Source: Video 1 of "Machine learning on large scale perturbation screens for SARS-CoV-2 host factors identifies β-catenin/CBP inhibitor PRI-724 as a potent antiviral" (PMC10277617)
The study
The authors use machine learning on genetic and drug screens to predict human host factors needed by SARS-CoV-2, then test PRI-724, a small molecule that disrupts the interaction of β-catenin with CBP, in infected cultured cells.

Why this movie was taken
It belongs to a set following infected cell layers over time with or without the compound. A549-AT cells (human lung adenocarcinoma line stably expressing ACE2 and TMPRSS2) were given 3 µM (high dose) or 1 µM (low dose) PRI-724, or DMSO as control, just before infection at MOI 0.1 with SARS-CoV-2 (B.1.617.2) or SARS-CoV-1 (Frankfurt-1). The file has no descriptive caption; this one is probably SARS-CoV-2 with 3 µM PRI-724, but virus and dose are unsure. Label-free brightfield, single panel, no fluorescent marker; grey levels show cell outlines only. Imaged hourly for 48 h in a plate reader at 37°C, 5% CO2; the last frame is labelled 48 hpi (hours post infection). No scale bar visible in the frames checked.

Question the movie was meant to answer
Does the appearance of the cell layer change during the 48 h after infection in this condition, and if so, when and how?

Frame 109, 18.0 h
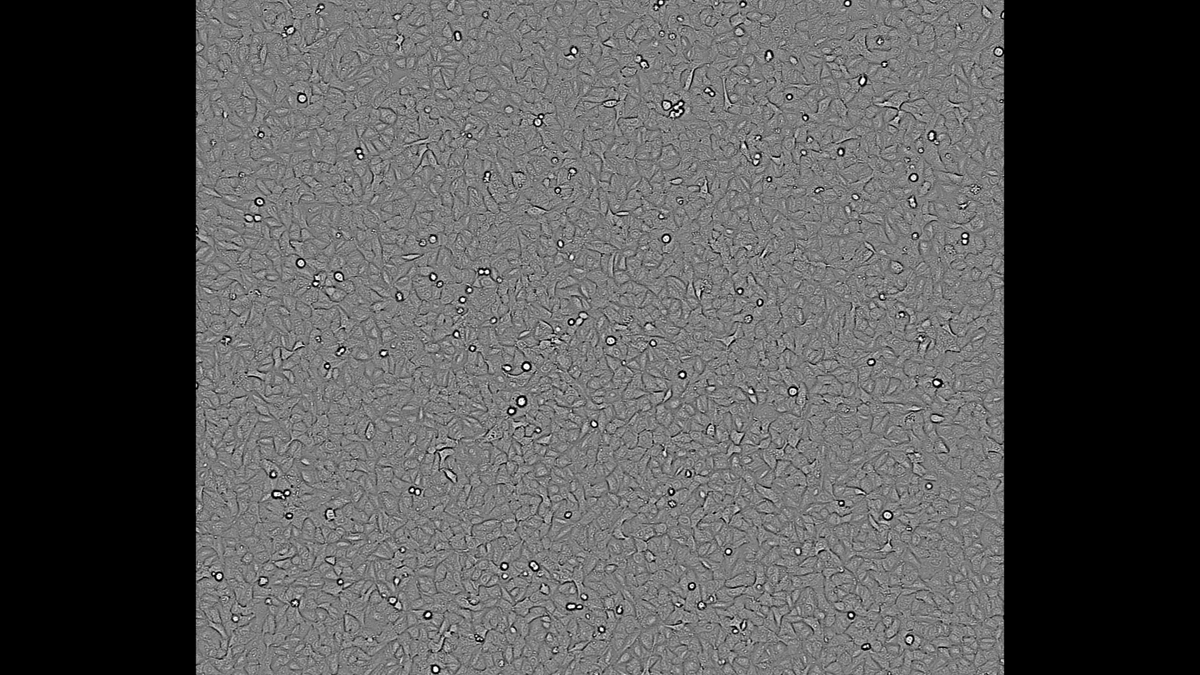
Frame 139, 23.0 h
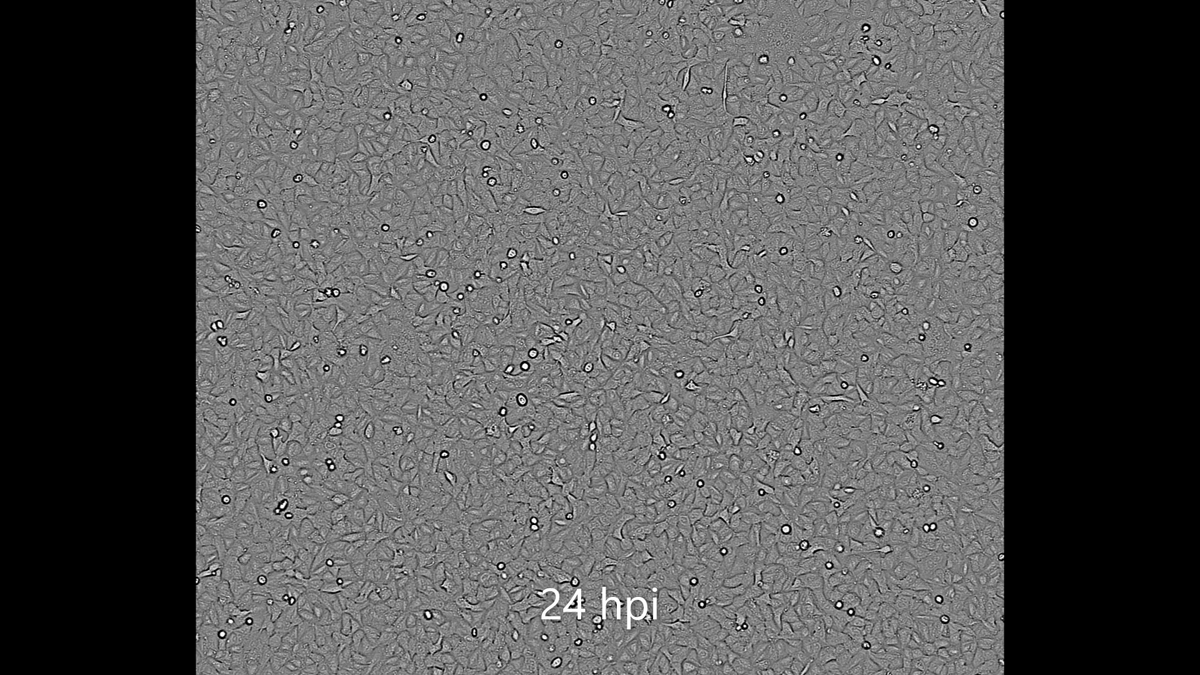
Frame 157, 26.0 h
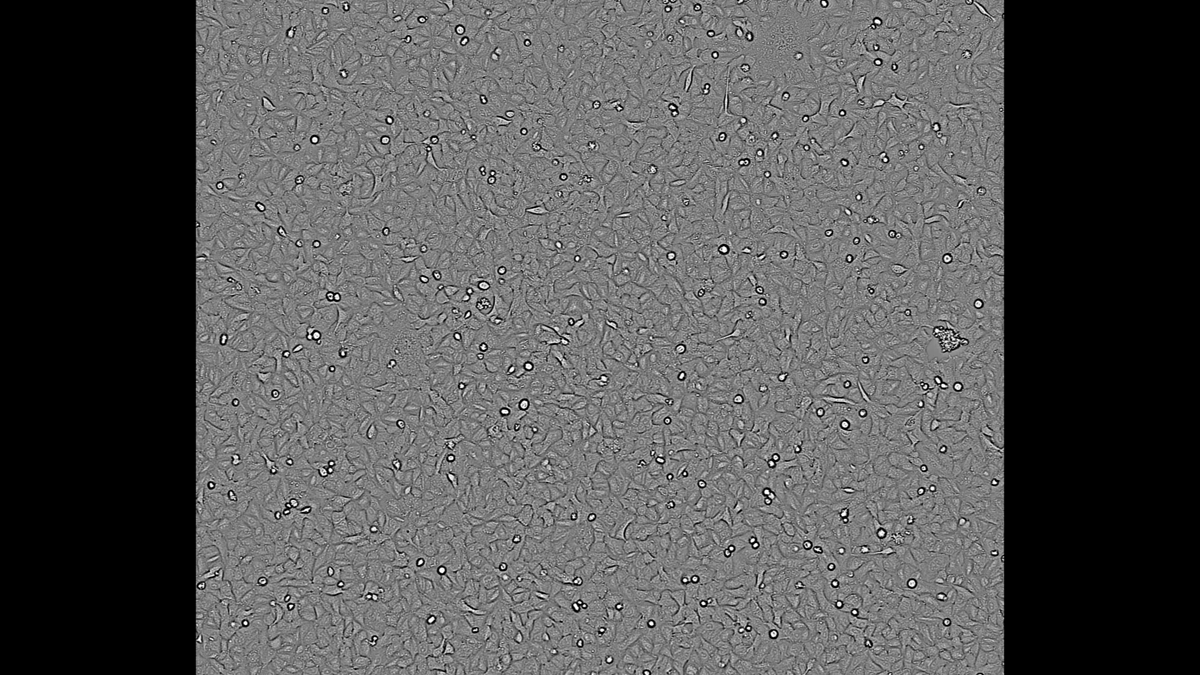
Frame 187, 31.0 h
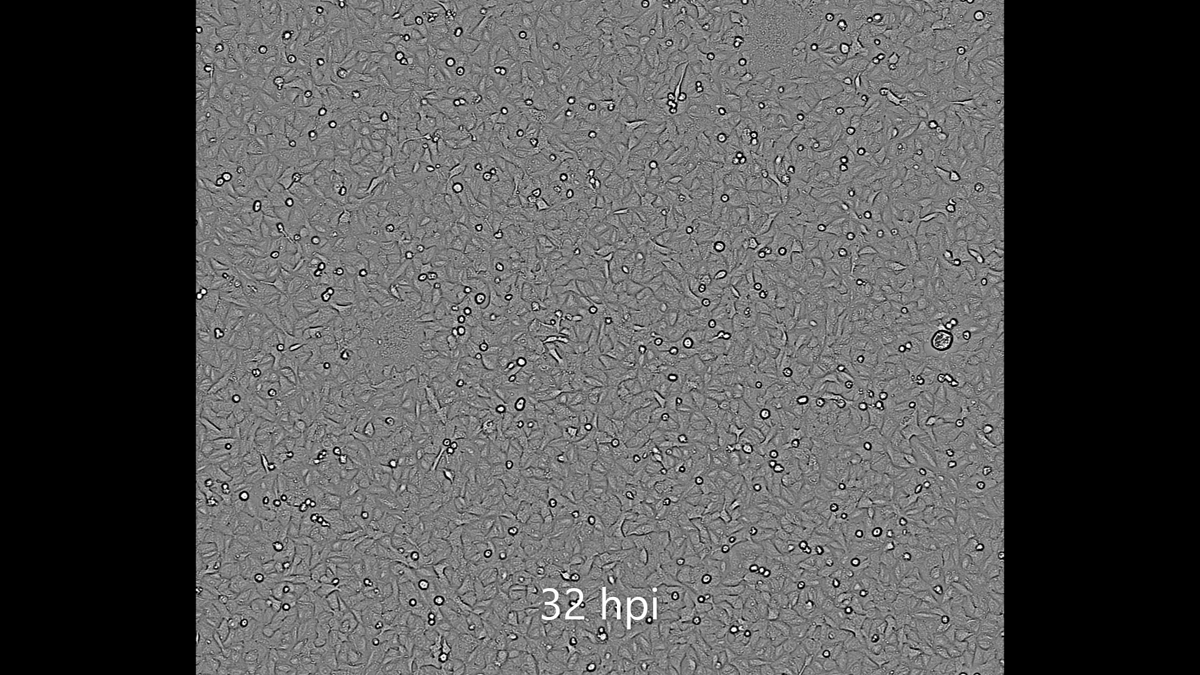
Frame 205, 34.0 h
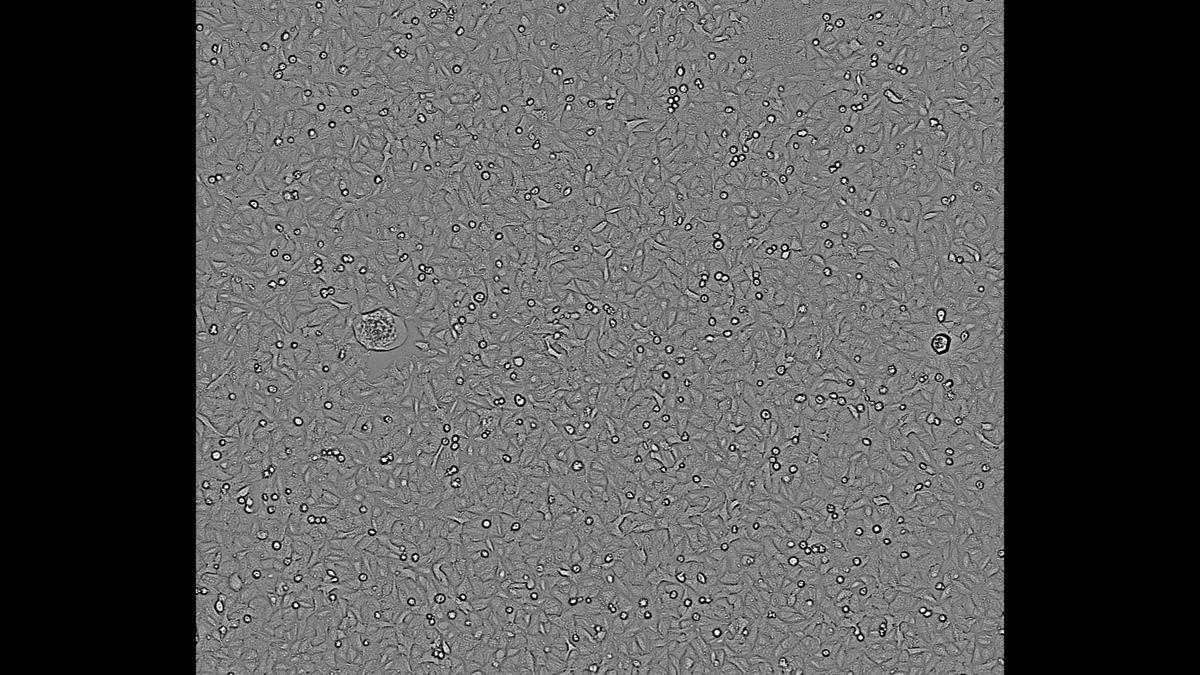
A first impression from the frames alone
Small round cells accumulate across the layer independently of visible fusion, then plateau without detaching. Seen in frames: small round cells fall to about 100-140 by 7-15 h, climb from about 17 h to 510-550 by 42 h, then level off. They lie among flat neighbours, most keep their sites from hour to hour, and the sheet stays attached. The earlier notes report a companion movie with a similar rise and no fused body. Inference: a process separate from syncytium formation makes cells round up but stay tethered. It could be a PRI-724 effect on survival or division, culture ageing, or single-cell infection outcomes. If it is a drug effect, brightfield scoring of rounding would mix toxicity with viral damage.

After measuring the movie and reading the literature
Single cells round up under high-dose drug
In the two filmed wells matched to 3 uM PRI-724, one per virus, scattered single cells round up from about 17 hours on and mostly stay on the sheet, which looks like drug-related cell death, although no uninfected well was filmed and no death marker was used.

What could not be tested comes first: no mock-infected well was filmed, the two DMSO sheets break up after about 20-24 h, there is one well per condition, and no death marker. The cause below is inferred.

In this film of a lung cell layer infected with SARS-CoV-2 and, by match to Figure 2, given 3 uM PRI-724, large round cells present at the start mostly vanish within hours, as dividing cells do. From about 17 h a mostly smaller, longer-lived kind builds up, taking the count from 84 to 471 at 48 h. The first reader's rise is real. The plateau is not: it comes from detectors that miss crowded cells. The sheet stays attached, but of 303 newly round cells only 0.56 are refound after 8 h, against 0.19 by chance, so retention is partial or partly missed.

About 14 of 28 randomly drawn new persistent cells pass through a ragged, blebbing stage before closing into a small sphere; others contract from a flat cell. That is the look of apoptosis, by one unblinded reading. Positions are near random, though the ring 60-120 px from fused bodies is the densest.

Drug, virus or age? Both wells at 3 uM, one per virus, give nearly the same curve (471 and 488), although the paper finds about 2% antigen-positive cells with SARS-CoV-2 and none with SARS-CoV-1 at 18 h. With SARS-CoV-1, persistent cells at 34 h are 229 at 3 uM and 108 at 1 uM. At 18 h persistent cells run 48 and 73 (3 uM), 36 and 38 (1 uM), 19 and 15 (DMSO), though total round cells then do not differ. Against a simple dose account, the two 1 uM wells differ more than twofold at 34 h (98 and 230); fusion removing cells in Video 2 may explain it, untested. Infection fits worse, as the more infected 1 uM well has fewer round cells. Culture age is weakened, not excluded.

The paper half-contains this. Figure 5A reports more sub-G1 cells with 10 uM PRI-724 with or without virus, and the Discussion lower cell number. Figure 2's stills show the specks multiplying beside a confluence plot fixed at 100%, without comment. PRI-724 rounds and kills melanoma cells by 48 h.

I conclude this is most likely ordinary drug toxicity (about 0.68), a new case of a known kind. What is left as new is the time course in this layer and that confluence and roughness do not register it. Mock-infected wells with a caspase reporter would settle it.

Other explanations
Culture age, low serum or crowding (about 0.2 as main cause): predicts a rise in every intact sheet. Against: Video 2's cell-rich areas stay at 2.0 per 10,000 px2 at 34 h, against 5.4-5.7 at 3 uM, and Videos 4 and 5 differ at equal age. For: no mock well, DMSO sheets lost early, all wells equally old.
Infection of single cells (about 0.08): predicts counts following viral load. Against: Videos 1 and 4 match despite different reported infection, and the more infected Video 2 rises least. For: source sub-G1 is higher in infected than mock PRI-724 cells (about 6% v 3.8%); spread after 18 h was not measured; densest ring lies 60-120 px from foci.
Mitotic arrest (about 0.03): late cells are mostly smaller, and about 14 of 28 look ragged first; source sees no G2/M change. Some late large cells are not accounted for.
Artefact of detector, focus or drift (below 0.02): visible by eye, shift control low, hourly steps 5 px or less.

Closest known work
Nearest: PMC12609419 (opened). PRI-724 in melanoma cells causes rounding and loss of adherence at 48 h, dose- and time-dependent, with annexin V and caspase-3/7 positivity, using time-lapse. Same: drug, rounding, timescale. Differs: cell type, 0.3-0.63 uM, no virus, adherence lost. Left as new here: the time course (from about 17 h) in a confluent infected A549-AT sheet, and that confluence and roughness do not register it.
PMC10277617 (source, opened): sub-G1 rise, lower cell number; no rounding counts.
PMC9318744 (passages opened): A549 ACE2/TMPRSS2 line with syncytia; nothing on isolated round cells in those passages.
Not opened, search openings only: PMC7564873 (PRI-724 raises sarcoma cell death); PMC12994306 (CBP/beta-catenin inhibition, apoptosis in head and neck carcinoma).

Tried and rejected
Two earlier detectors missed many late cells and gave a false plateau; a third returned no output. Tested without support: late cells as a graded excess near foci, a top-to-bottom gradient, clustering. Noted, not pursued: large round cells at the 9 h sample are 24, 22, 28, 25 in the four PRI-724 movies and 60, 80 in DMSO; at 6 h 23, 24, 33, 29 v 96, 93. This suggests early loss of mitoses with the drug and agrees with the paper's cell-cycle data, but medium or plate position is not excluded.

